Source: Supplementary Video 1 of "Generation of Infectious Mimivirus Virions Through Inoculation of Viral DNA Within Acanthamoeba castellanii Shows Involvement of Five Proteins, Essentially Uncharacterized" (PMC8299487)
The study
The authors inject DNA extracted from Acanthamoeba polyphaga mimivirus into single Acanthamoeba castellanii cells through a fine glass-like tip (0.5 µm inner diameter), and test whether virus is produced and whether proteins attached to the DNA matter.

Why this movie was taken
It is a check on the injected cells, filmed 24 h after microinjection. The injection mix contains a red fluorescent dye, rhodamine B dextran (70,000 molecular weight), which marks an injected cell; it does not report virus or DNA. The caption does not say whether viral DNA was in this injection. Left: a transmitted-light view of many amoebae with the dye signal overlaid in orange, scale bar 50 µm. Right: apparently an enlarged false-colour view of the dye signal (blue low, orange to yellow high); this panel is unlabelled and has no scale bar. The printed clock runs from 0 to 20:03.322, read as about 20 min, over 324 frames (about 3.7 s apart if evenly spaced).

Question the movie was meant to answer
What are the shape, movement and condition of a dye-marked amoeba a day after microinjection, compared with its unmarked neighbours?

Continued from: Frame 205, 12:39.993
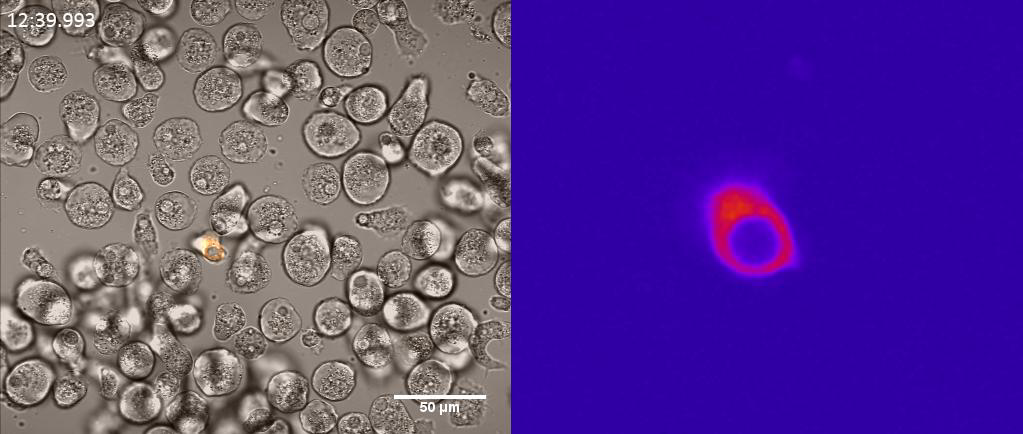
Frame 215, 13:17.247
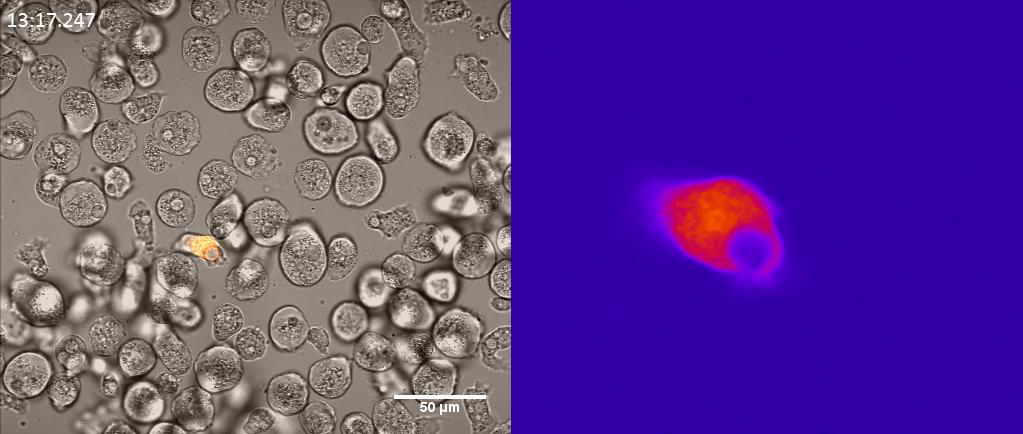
The marked amoeba reverses its retraction and pushes cytoplasm back toward its front. From 12:47 to 12:51 dextran spreads into the base of a pale lobe that has reappeared ahead of it, lengthening the whole outline from about 20 to 27 µm. The bright body then broadens more slowly, with a faint haze running into the lobe. This repeated refilling fits a thin or out-of-focus lobe of the same cell better than light scattered by a neighbour. Rear contraction probably drives the flow: a short, dim tail forms behind the dextran-free compartment by 12:51 and largely shortens or blurs by 13:17.

The compartment hardly moves, so the cell extends without crawling. It appears to shrink gradually from about 7 to 5.5–6 µm as its edge softens. Cytoplasm spreading over it or a focal shift fits better than the abrupt collapse of vacuole discharge, although slow volume loss remains possible.

A nearby pear-shaped unmarked amoeba compacts into an angular cell, so its response runs opposite.

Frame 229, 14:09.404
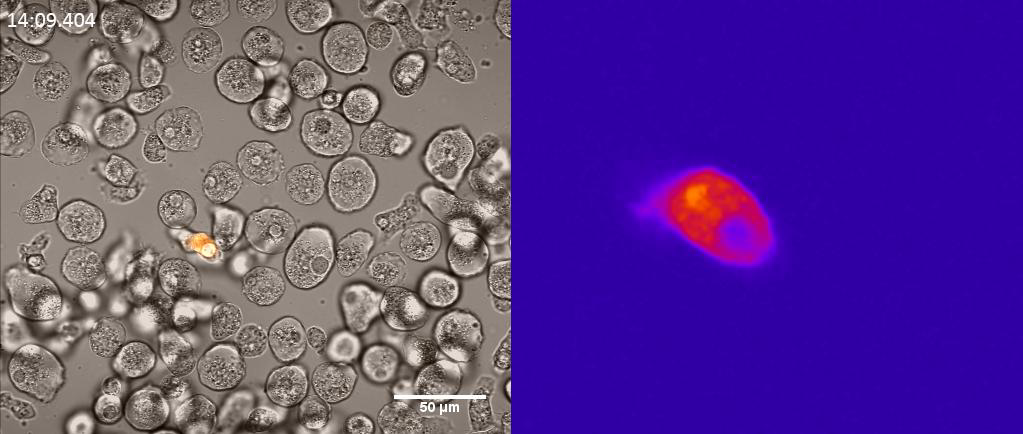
The marked amoeba finishes filling its front, then contracts. By 13:24 dextran occupies the pale lobe and a short bulge on its flank, which supports the lobe belonging to this cell. The front then narrows as cytoplasm brightens in the forward body. By 13:43 a rounded, dextran-filled knob about 3 µm wide bulges beside the rear compartment, and it is absorbed by 14:01. Its shape and speed suggest a bleb, where contraction forces cytoplasm through a weak patch of cortex, although a folded rear lobe remains possible. No dextran escapes visibly.

By 14:09 the body is a smooth oval with only a faint, thin process in front. Its rear and compartment have advanced about 3–4 µm without a matching front advance, so this is shortening rather than a crawling step. The compartment grows less distinct but does not vanish, probably because cytoplasm now overlies it.

An unmarked compact amoeba opens into a lobed form between 13:43 and 13:50, and a large egg-shaped one gains a clear round vacuole, by filling or by coming into focus.

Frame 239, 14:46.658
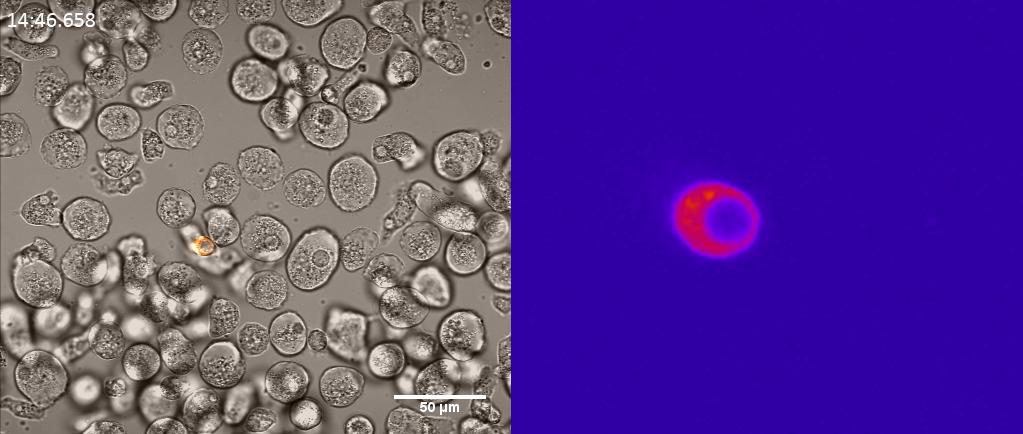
The marked amoeba draws in its front, and its dextran outline becomes round again. The thin front process shortens to a stub by 14:20 and is gone by 14:35; the rear draws in too, and by 14:46 the dextran forms an outline about 11–12 µm across. Cortical tension probably overtakes protrusion, as in earlier cycles. Yet dextran in view falls by more than half, though rounding should thicken the cell, and a pale lobe still projects where the front was. Much of the amoeba has therefore probably tilted out of focus. No spreading cloud indicates a leak.

The dextran-free compartment becomes sharp again from 14:16, at about 6–7 µm, and shifts about 3 µm forward. This supports overlying cytoplasm or focus, rather than volume loss, as the cause of its earlier fading.

A round unmarked amoeba nearby offers a comparison. Its own clear body holds a bright central spot, as expected of a nucleus with its large nucleolus (described in a related species, PMC4173000), and fades at 14:20–14:28 but is faintly visible again by 14:46, so focus or rolling hid it. The marked cell's compartment has no such spot and looks more like a vacuole.

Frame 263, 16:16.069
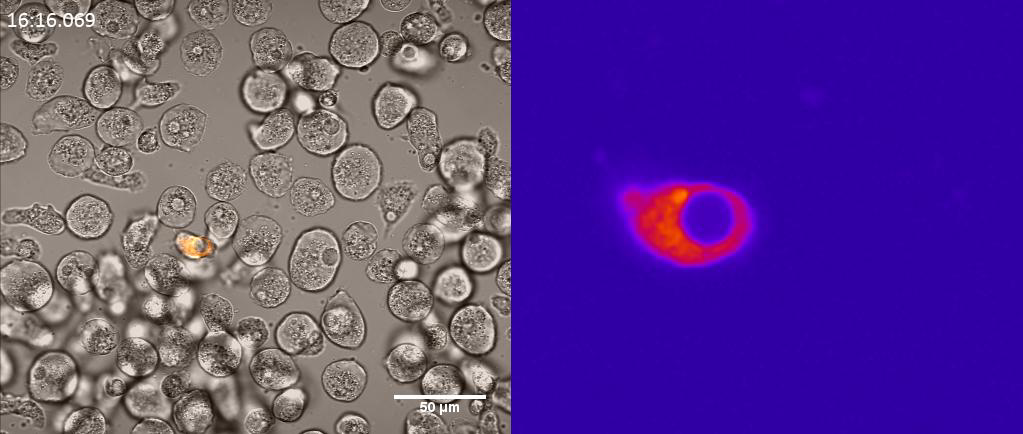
The marked amoeba keeps a steady form for about a minute, one of its longest rests in the movie, then quickly sends dextran-rich cytoplasm outward again. By 15:16 the cytoplasm in focus is an almost even shell around the dextran-free compartment, about 11 µm across. The cell is not simply a ball, however: throughout the rest a pale, blurred lobe projects from one side, making it over 20 µm long. Dextran fills that side between 15:46 and 16:01, lengthening the dye-marked outline to about 17 µm. By 16:16 the front carries a small, dimmer knob, perhaps a bleb or the corner of a new lobe. Cytoplasm flowing into the existing lobe, or that lobe settling into focus, explains the speed better than a front built from scratch. The recovered brightness argues against lasting dye loss.

The rear advances only about 1 µm, so this is extension without clear crawling. The compartment, about 7 µm wide and smooth, does not visibly empty.

A compact unmarked amoeba also elongates by 15:31, and another raises short spikes, probably acanthopodia.

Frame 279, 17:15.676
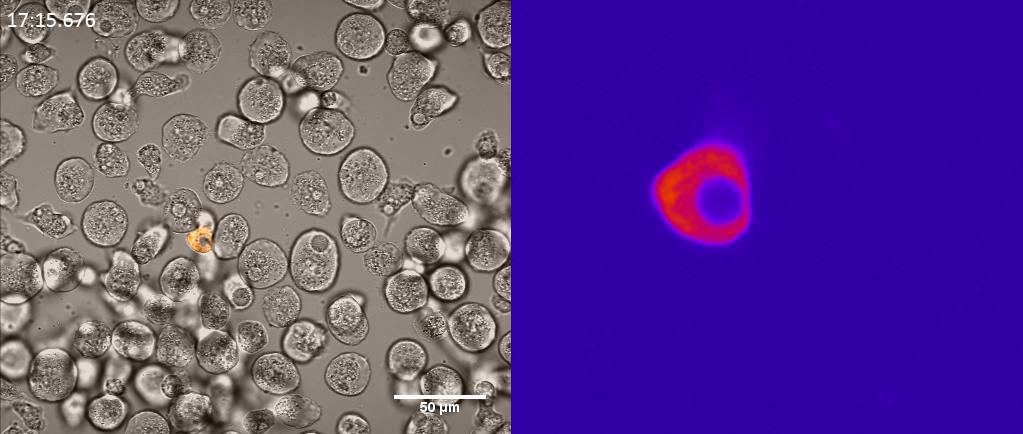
The marked amoeba fails to turn its new front into a crawl: it draws the front back and leaves thin processes that are then absorbed. By 16:27 the knob has gone and the dextran-rich body has shortened to about 14 µm, with one small dextran spot beyond it. By 16:31 a thin stalk joins that spot to the body, so it is a process tip rather than a shed fragment. By 16:34 the body has broadened again and carries two processes, one about 9 µm long. They shorten over the next half minute, leaving only a corner by 17:04. They could be acanthopodia or retraction fibres, where membrane stays attached as the front withdraws; I favour the latter.

By 17:15 cytoplasm bulges about 5 µm toward a different side, where haze overlies a refractile body, so the cell may be redirecting its front or tilting. The rear barely moves. The dextran-free compartment softens without emptying, probably through overlying cytoplasm or focus.

An elongated unmarked amoeba pushes out a clear lobe by 16:45, a broader protrusion than the marked cell's thin processes.

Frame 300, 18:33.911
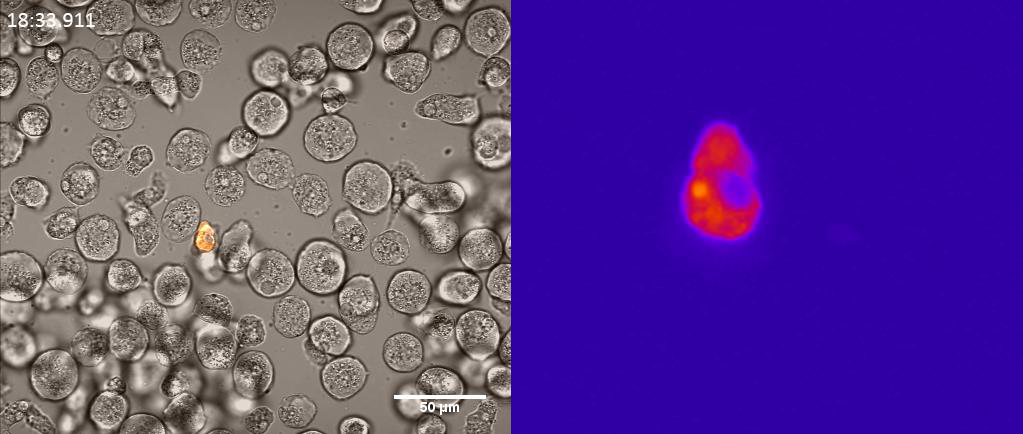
The marked amoeba abandons its side bulge, becomes round, then shows a lobe in a new direction. The bulge's dextran is drawn in by 17:30, its pale part follows by about 17:50, and the dextran-filled outline is then only about 10–12 µm across and strongly refractile, probably through cortical contraction. A rounded lobe about 6 µm long fills with dextran within one 4 s step, between 18:30 and 18:34, while the opposite edge stays put. A pale body already lay there, so the lobe probably entered focus or filled, rather than grew at that speed.

The dextran-free compartment narrows to about 4–5 µm by 17:52, then reaches the cell edge as an open-looking notch by 18:22. Rolling or tilting fits, but partial vacuole discharge is now harder to exclude. It remains visible, smaller and fainter. Small dextran-bright spots also appear, perhaps loaded vesicles or thicker folds; no leak is evident.

The adjacent unmarked oval cell becomes angular and extends a clear lobe. The egg-shaped cell rounds up, and its vacuole loses its sharp rim but persists as a darker disc, so it has probably changed depth rather than emptied.

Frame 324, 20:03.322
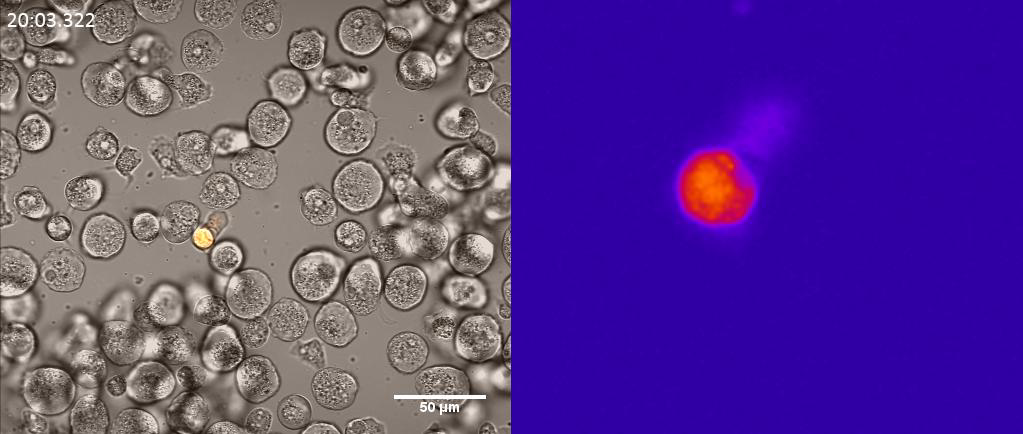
The marked amoeba ends as a dextran-bright ball with a new clear lobe growing from it. Its earlier lobe is absorbed by 18:48, a tapered projection about 8 µm long emerges on the opposite side by 19:03, and that is drawn back by 19:18. A small corner then appears and smooths away, leaving a ball about 11–12 µm across with little net travel. Cortical contraction probably overtakes each local push.

From about 18:44 a smooth, granule-free lobe swells out beside the notch left by the dextran-free compartment. It grows from about 6 µm to about 13 by 8 µm and gathers dim dextran. A bleb or a thin hyaline lobe of the same cell fits best; confinement argues against a free leak, though a bulging vacuole is not excluded.

The compartment fades by 19:03, leaving only an edge notch. Rolling, overlying cytoplasm or slow discharge could each do this. A large unmarked neighbour's clear vacuole moves inward and fades only after about 19:45, which fits a change of depth.

Two elongated neighbours also become compact. A day after injection, the marked cell thus retains dye and reshapes reversibly, but crawls only intermittently; its infection state remains unknown.

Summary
Acanthamoeba reshapes as actin-driven pushing alternates with cortical contraction, and it crawls only when adhesion and rear release follow in order. Neither actin nor adhesion is labelled here, so this mechanism is inferred from other work. The dextran-marked amoeba alternates between extended outlines (up to about 24 µm in dextran at 10:10, 27 µm with pale lobes at 13:17) and compact dextran outlines of about 11–12 µm (02:29, 08:41, 15:16). The compact outlines are probably slices through a larger cell: dextran in view drops to between a fifth and a third of its starting total, a pale lobe often stays attached, and dextran later refills it. Most pushes are not followed by the rear. The clearest crawling step, front then rear, comes at 07:04–07:49, with further shifts until 09:56. Net displacement is about 28 µm, part of it probably drift or pushing by neighbours. A dextran-free compartment, 6–7 µm wide, persists for about 17 min, then shrinks and fades into an edge notch by 19:03. A clear lobe grows beside that notch from 18:44. Unmarked neighbours also round, spread and crawl, and two lose a clear vacuole abruptly (07:19–07:30, 11:03–11:07).

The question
The movie answers this partly. A day after injection, the marked amoeba holds its dextran: the total in view returns to about its starting level at 10:25 and 13:24, so no large loss is seen. It changes shape reversibly (04:46, 09:56, 14:09) and crawls at least once (07:04–07:49). Its shapes lie within its neighbours' range, since many are round or lobed throughout. After about 10 min it travels less than a flattened neighbour that crawls over 20 µm (11:33–12:39). One marked cell, crowding and focus changes prevent a firm comparison. There is no mock-injected control, viability stain or viral marker, so neither injection damage nor infection can be judged.

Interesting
First, the dextran-free compartment shows no clear emptying for about 17 min. It is smooth, without the central nucleolus expected of an Acanthamoeba nucleus (PMC4173000), so I favour a vacuole, although no second dye-free nucleus is seen. Slow cycling is not peculiar to this cell: the neighbour it touches shows no lasting emptying until 11:03, and another shows no clear vacuole from 07:30 until about 13:15. Mimivirus-infected cells also keep contractile vacuoles until just before bursting (PMC10100661), so its presence says nothing about infection. A DNA stain, a vacuole-membrane marker and osmotic shifts would test this.

Second, the compact dextran outline probably understates the cell. The dye falls and recovers together with the outline, and a pale lobe fills with dextran within seconds (09:56–10:10, 15:46–16:01). I am fairly confident that this is one cell moving through the focal slice, with cytoplasm also flowing between thick and thin parts. Z-stacks with a membrane dye would separate the two and give a true volume.

Third, the clear lobe that grows at 18:44–20:03 to about 13 by 8 µm is free of granules and only dimly dextran-filled. It could be a bleb, a hyaline lobe or, less likely, a bulging vacuole, and it begins where the compartment met the cell edge. Actin and membrane markers would decide.

